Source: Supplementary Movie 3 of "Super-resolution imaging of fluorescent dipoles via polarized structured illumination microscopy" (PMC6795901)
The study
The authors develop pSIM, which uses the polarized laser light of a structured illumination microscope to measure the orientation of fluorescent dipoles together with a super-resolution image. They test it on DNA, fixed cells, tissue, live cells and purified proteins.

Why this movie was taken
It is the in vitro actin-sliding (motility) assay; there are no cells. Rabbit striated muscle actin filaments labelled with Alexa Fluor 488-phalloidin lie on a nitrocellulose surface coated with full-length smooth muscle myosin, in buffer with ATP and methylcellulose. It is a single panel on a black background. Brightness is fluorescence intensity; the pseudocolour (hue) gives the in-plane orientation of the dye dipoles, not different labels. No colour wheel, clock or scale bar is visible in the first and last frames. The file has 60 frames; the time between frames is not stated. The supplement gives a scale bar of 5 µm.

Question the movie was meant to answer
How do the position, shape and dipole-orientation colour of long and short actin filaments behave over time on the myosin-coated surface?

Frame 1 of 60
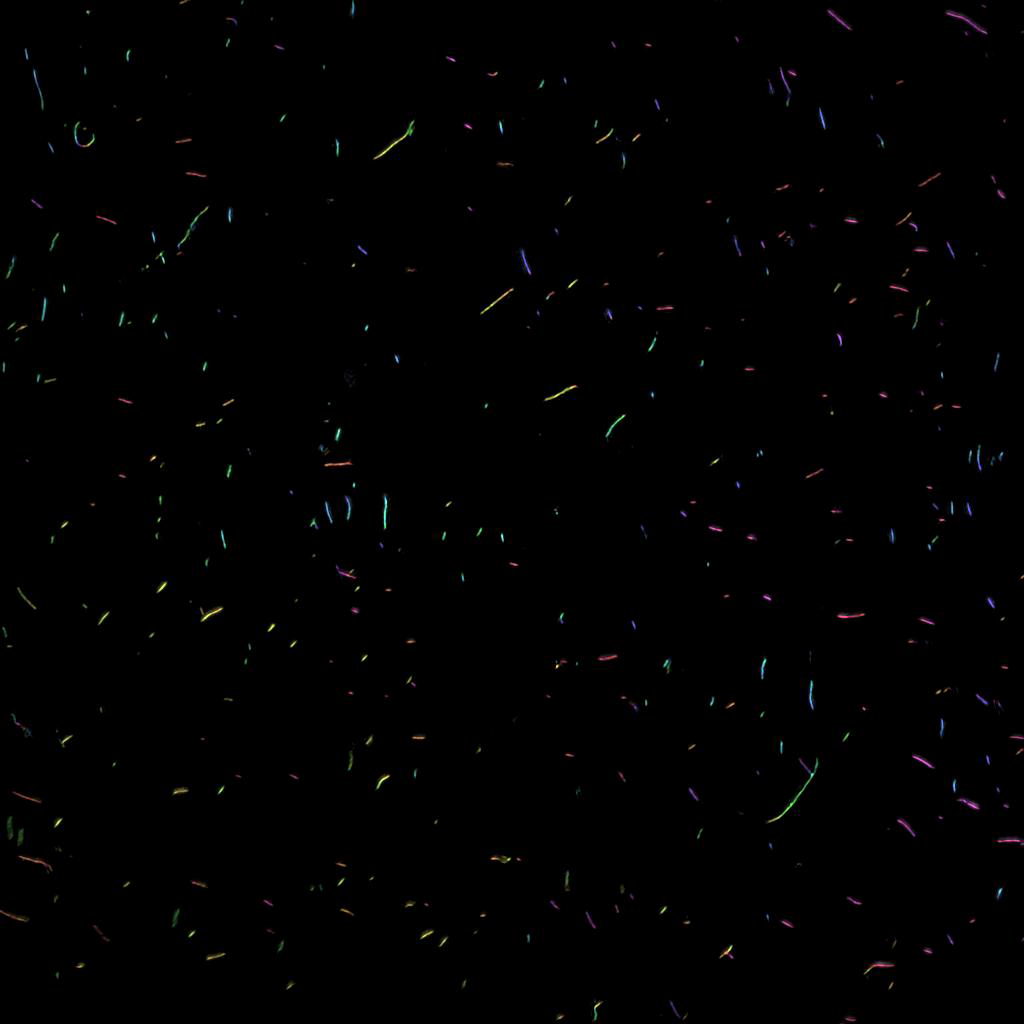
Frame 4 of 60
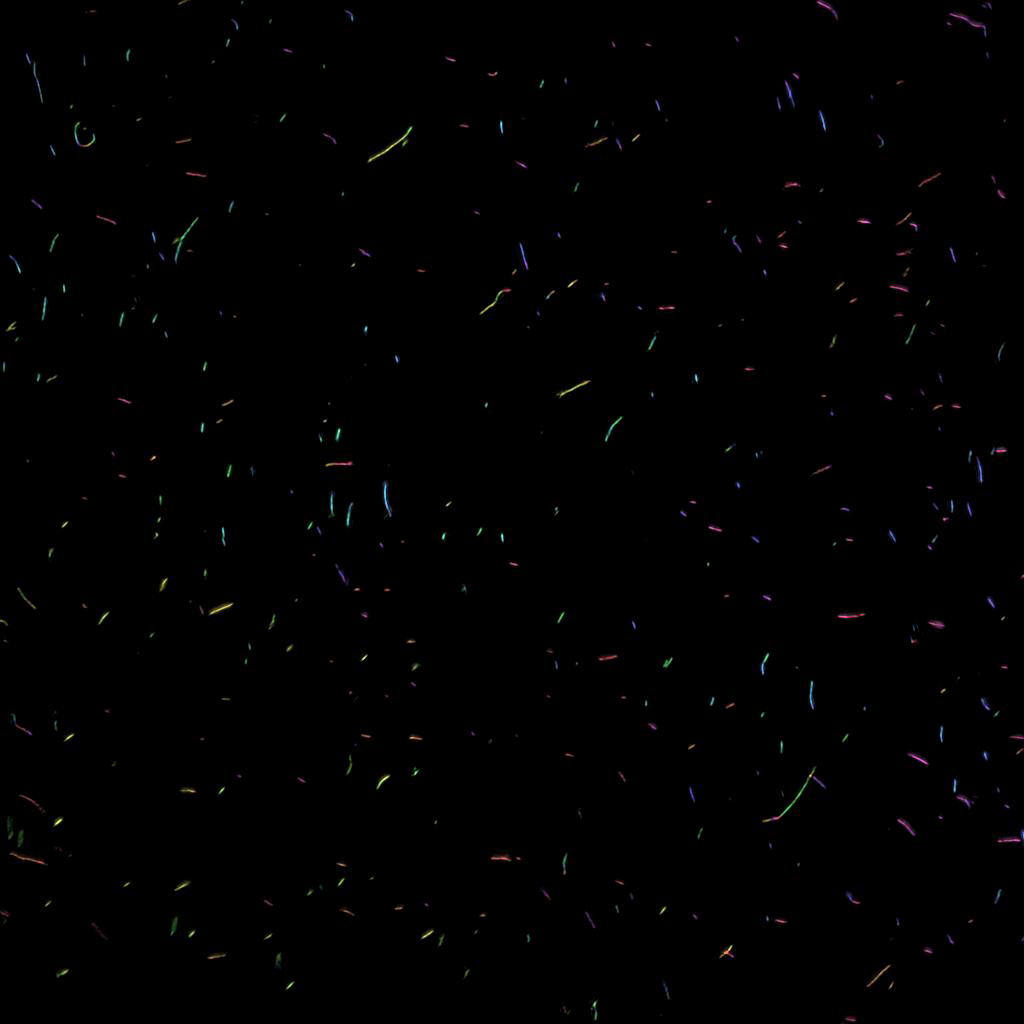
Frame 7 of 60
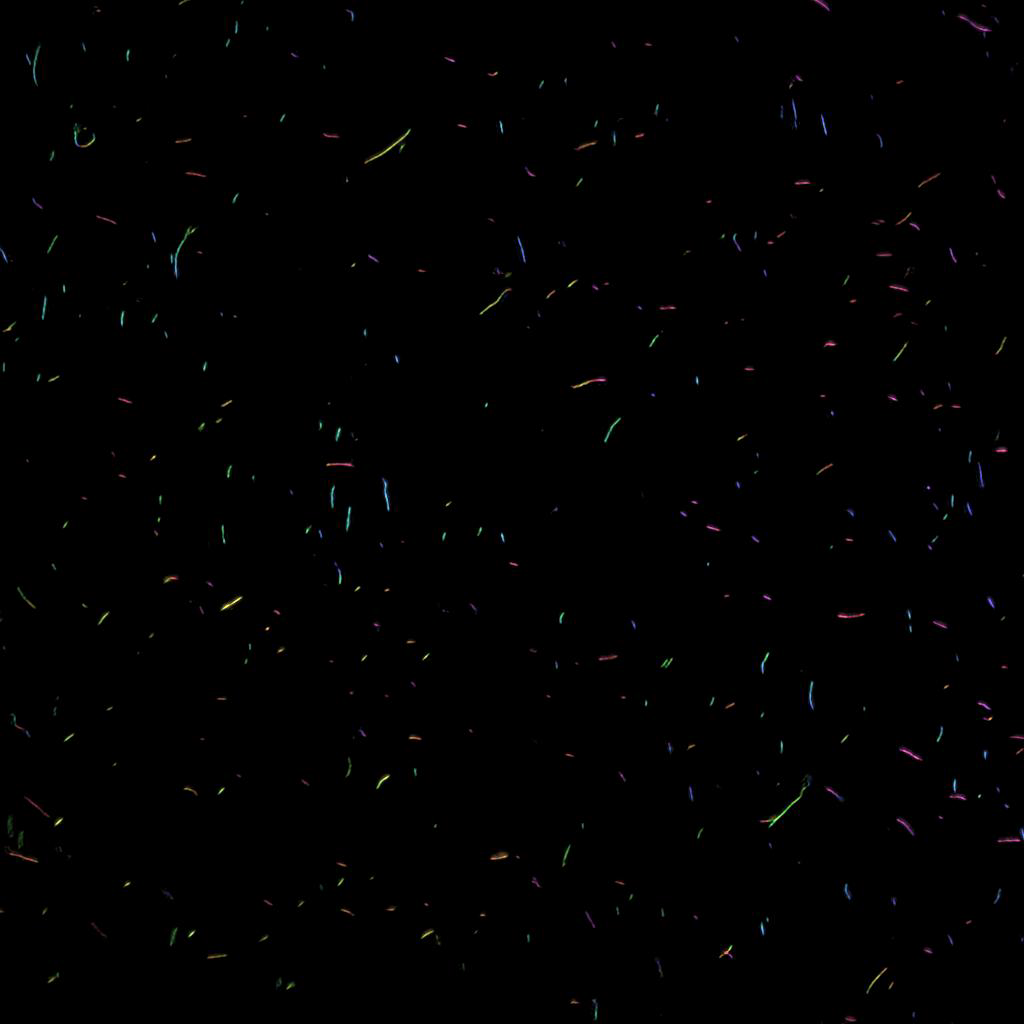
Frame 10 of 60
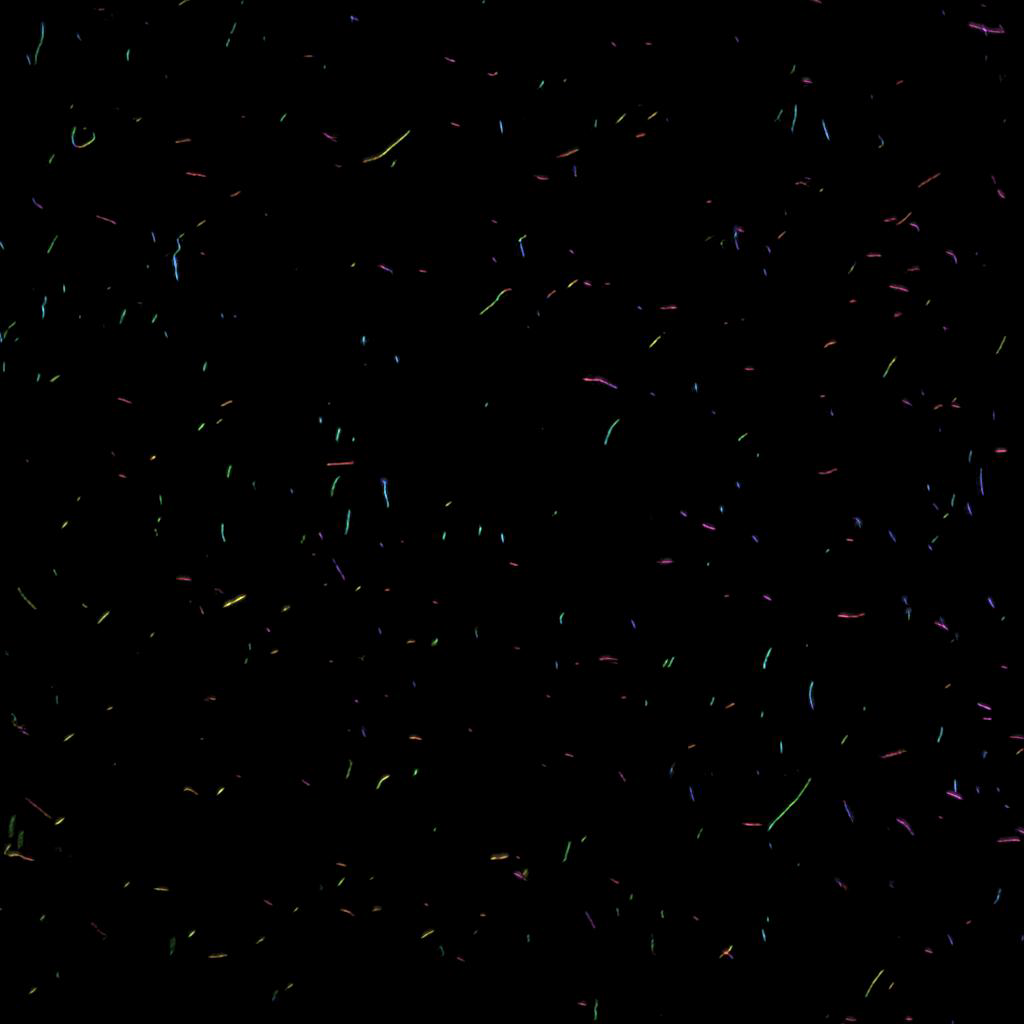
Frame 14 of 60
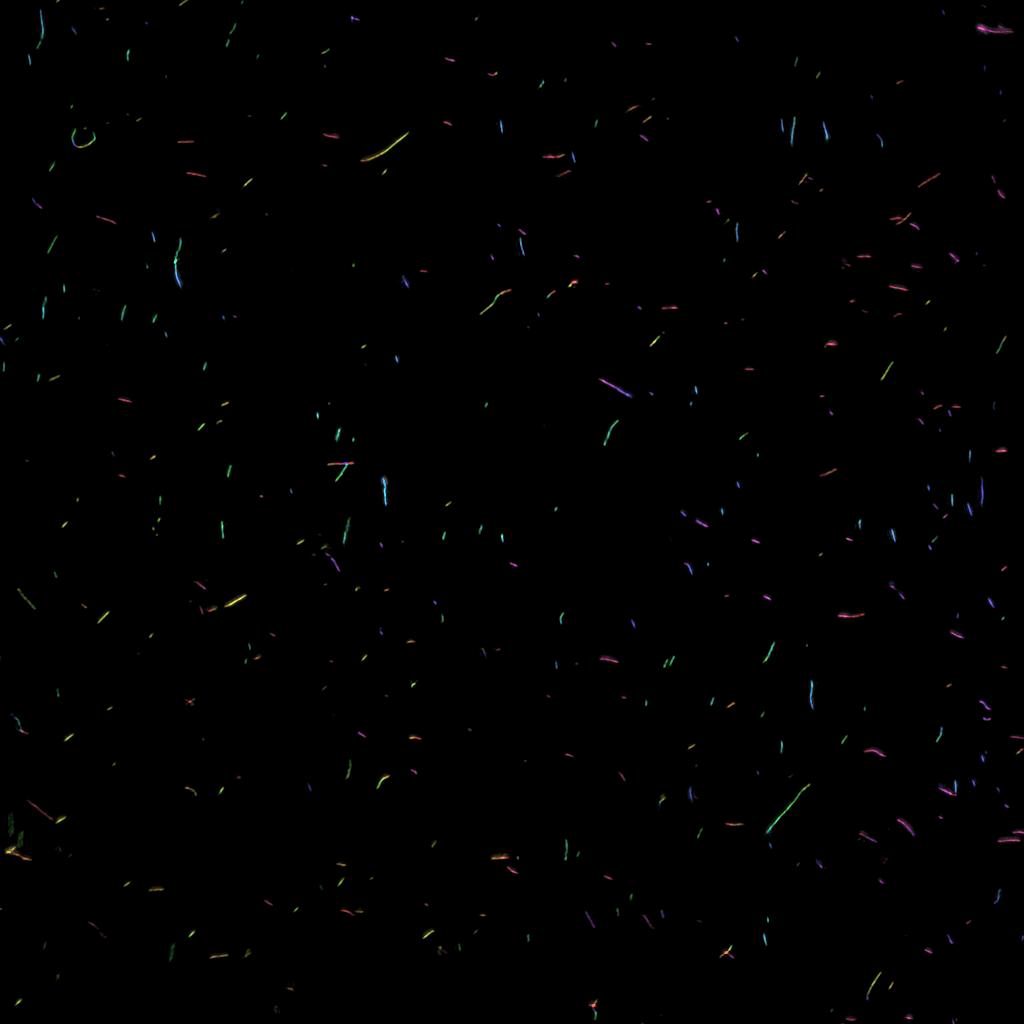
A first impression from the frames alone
The long sliding filaments all make a net left-handed (counterclockwise) turn in the image. Seen: the left filament goes from down-left to down, right, up and finally up-left. The upper-left and lower-right filaments both go from down-left toward straight down. The central rod first turns the other way, then turns level, up and later toward the left. All four net turns have the same sense. The left filament's tip swings back once, around frames 19-22. Shorter filaments do not clearly follow the rule: of the two upright mid-left neighbours, the upward one turns right then left and the downward one turns slightly right, and a short filament above them turns right before parking. Known: actin is helical, myosins can apply torque as well as thrust, and some class I myosins give one-handed curved gliding. Inference: smooth muscle myosin may steer long filaments with a weak handedness that chance head capture hides on short ones. Four filaments may still be coincidence, and the image could be mirrored.

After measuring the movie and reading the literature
No shared turning direction among sliding actin filaments
Four conspicuous actin filaments gliding on smooth muscle myosin each end up turned counterclockwise, but over all 118 tracked movers in this one movie left and right turns were equally common (59 and 59), so their agreement is most likely chance plus selection, although too few long filaments were present to exclude a weak effect.

This is one recording with no independent repeat, and it contains few long filaments, so a weak effect limited to them cannot be properly tested.

Actin filaments slide over smooth muscle myosin, and the first reader noticed that four long ones end with a net counterclockwise turn. For those four of four it is correct: the leading tips turn by +213, +147, +57 and +53 degrees (montages). Sampled drift is at most 0.3 pixel and no adjacent frames repeat.

The turning is not steady. The upper-left filament drifts clockwise, then makes one kink in frames 25-29. The central rod first turns clockwise by about 50 degrees. The left and lower-right filaments swing back part of the way.

It is not a rule for the field. Of 118 moving tracks, 59 turn counterclockwise and 59 clockwise. Mean path curvature is 0.55 degrees per micrometre with a spread of 21. Curvature injected into the same tracks is clear at 10 degrees per micrometre and marginal at 5. Among 25 tip tracks above 16 pixels, 13 turn counterclockwise, 7 clockwise and 5 neither. One clockwise case is plain by eye; two others are small and wobbling.

Some measurements lean the other way. Above 20 pixels the count is 9 to 4 (p=0.044, uncorrected over seven cutoffs), above 28 pixels 5 to 1, and tracks present in frame 1 lean 36 to 28. Without the four filaments that suggested the idea, the excess above 20 pixels falls to 5 to 4 (p=0.50). But that held-out set has only 23% power to detect 10 degrees per micrometre; the set above 16 pixels has 60%, and full power at 18. Strong handed steering is therefore excluded, a weak long-filament one is not.

The source paper does not discuss handedness; Fig. 4b pictures the left filament's U-turn, and the review file and supplement text read add nothing. The nearest paper opened reports clockwise gliding at 18 degrees per micrometre for Chara myosin XI and 0.47 +/- 8.8 for skeletal myosin II. This movie resembles the second. Reported myosin II torque rolls actin about its own axis, which need not steer it in the plane.

I conclude that undirected tip turns plus selection explain the four (about 82%). The turns are seen; their cause is not. Image parity is unknown and the scale is inferred, but neither changes the equal counts.

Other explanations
1) Weak handed steering by smooth muscle myosin, mainly on long filaments (about 12%). For: CCW excess among long tips (9/4/3 at >=20 px, p=0.044 uncorrected); myosin II is reported to produce off-axis torque (stated in PMC10646037). Against: the excess depends on the four hypothesis-generating filaments; held out 5/4/3, p=0.50, but with power only 0.23 at 10 deg/um, so this is absence of support, not exclusion. Roll about the long axis need not turn a filament in the plane. 
2) Strong handed gliding as with myosin XI (<1%): injected 18 deg/um gives 60/11 against the observed 36/34, and held-out tips >=16 px have power 1.00. 
3) Drift or field rotation (<1%): drift <=0.3 px in sampled frames; parked rods keep orientation. 
4) Mirrored image: parity unknown; it would reverse the named sense, not create a bias. 
5) Tracking errors hiding a bias (about 4%): the pipeline recovers the left filament (+220 centroid, +213 tip) and injected curvature, but tracks are fragmented, crossings may swap identity, and frame-1 tracks lean slightly CCW.

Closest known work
Nearest: PMC12867714 (opened in passages). Actin on Chara myosin XI turns clockwise at 18 +/- 6.3 deg/um (112 filaments), from the leading tip; rabbit skeletal muscle myosin II gives 0.47 +/- 8.8. Same: signed in-plane curvature of gliding actin. Different: motor. Our 0.55 +/- 20.9 deg/um on smooth muscle myosin resembles its myosin II reference in mean, with more scatter. 
PMC10374968 (opened in passages): Drosophila myo1D turns actin counterclockwise, myo1C has no preference. 
PMC10646037 (opened in passages): left-handed corkscrewing about the filament axis by myosin IC, stated to match myosin II and V; roll, not in-plane turning. 
Searches showed no paper on handed gliding by smooth or nonmuscle myosin II. What is left as new: nothing positive; only an underpowered null from one movie.

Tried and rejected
First tip script gave no output, rewritten. Centroid and tip measures both kept because a long filament's centroid lags its tip (upper-left +6 vs +53 deg) and they can disagree in sign (track 80: -62 vs +46). Resampling steps of 8-20 px gave the same null. Tip tracks 10-16 px lean CW (mean -13 deg, p=0.43) and >=16 px CCW (p=0.07): neither accepted. My earlier reading that about 5 deg/um could be seen holds only for all movers pooled, not for long filaments. Movie 4 rejected as a repeat.

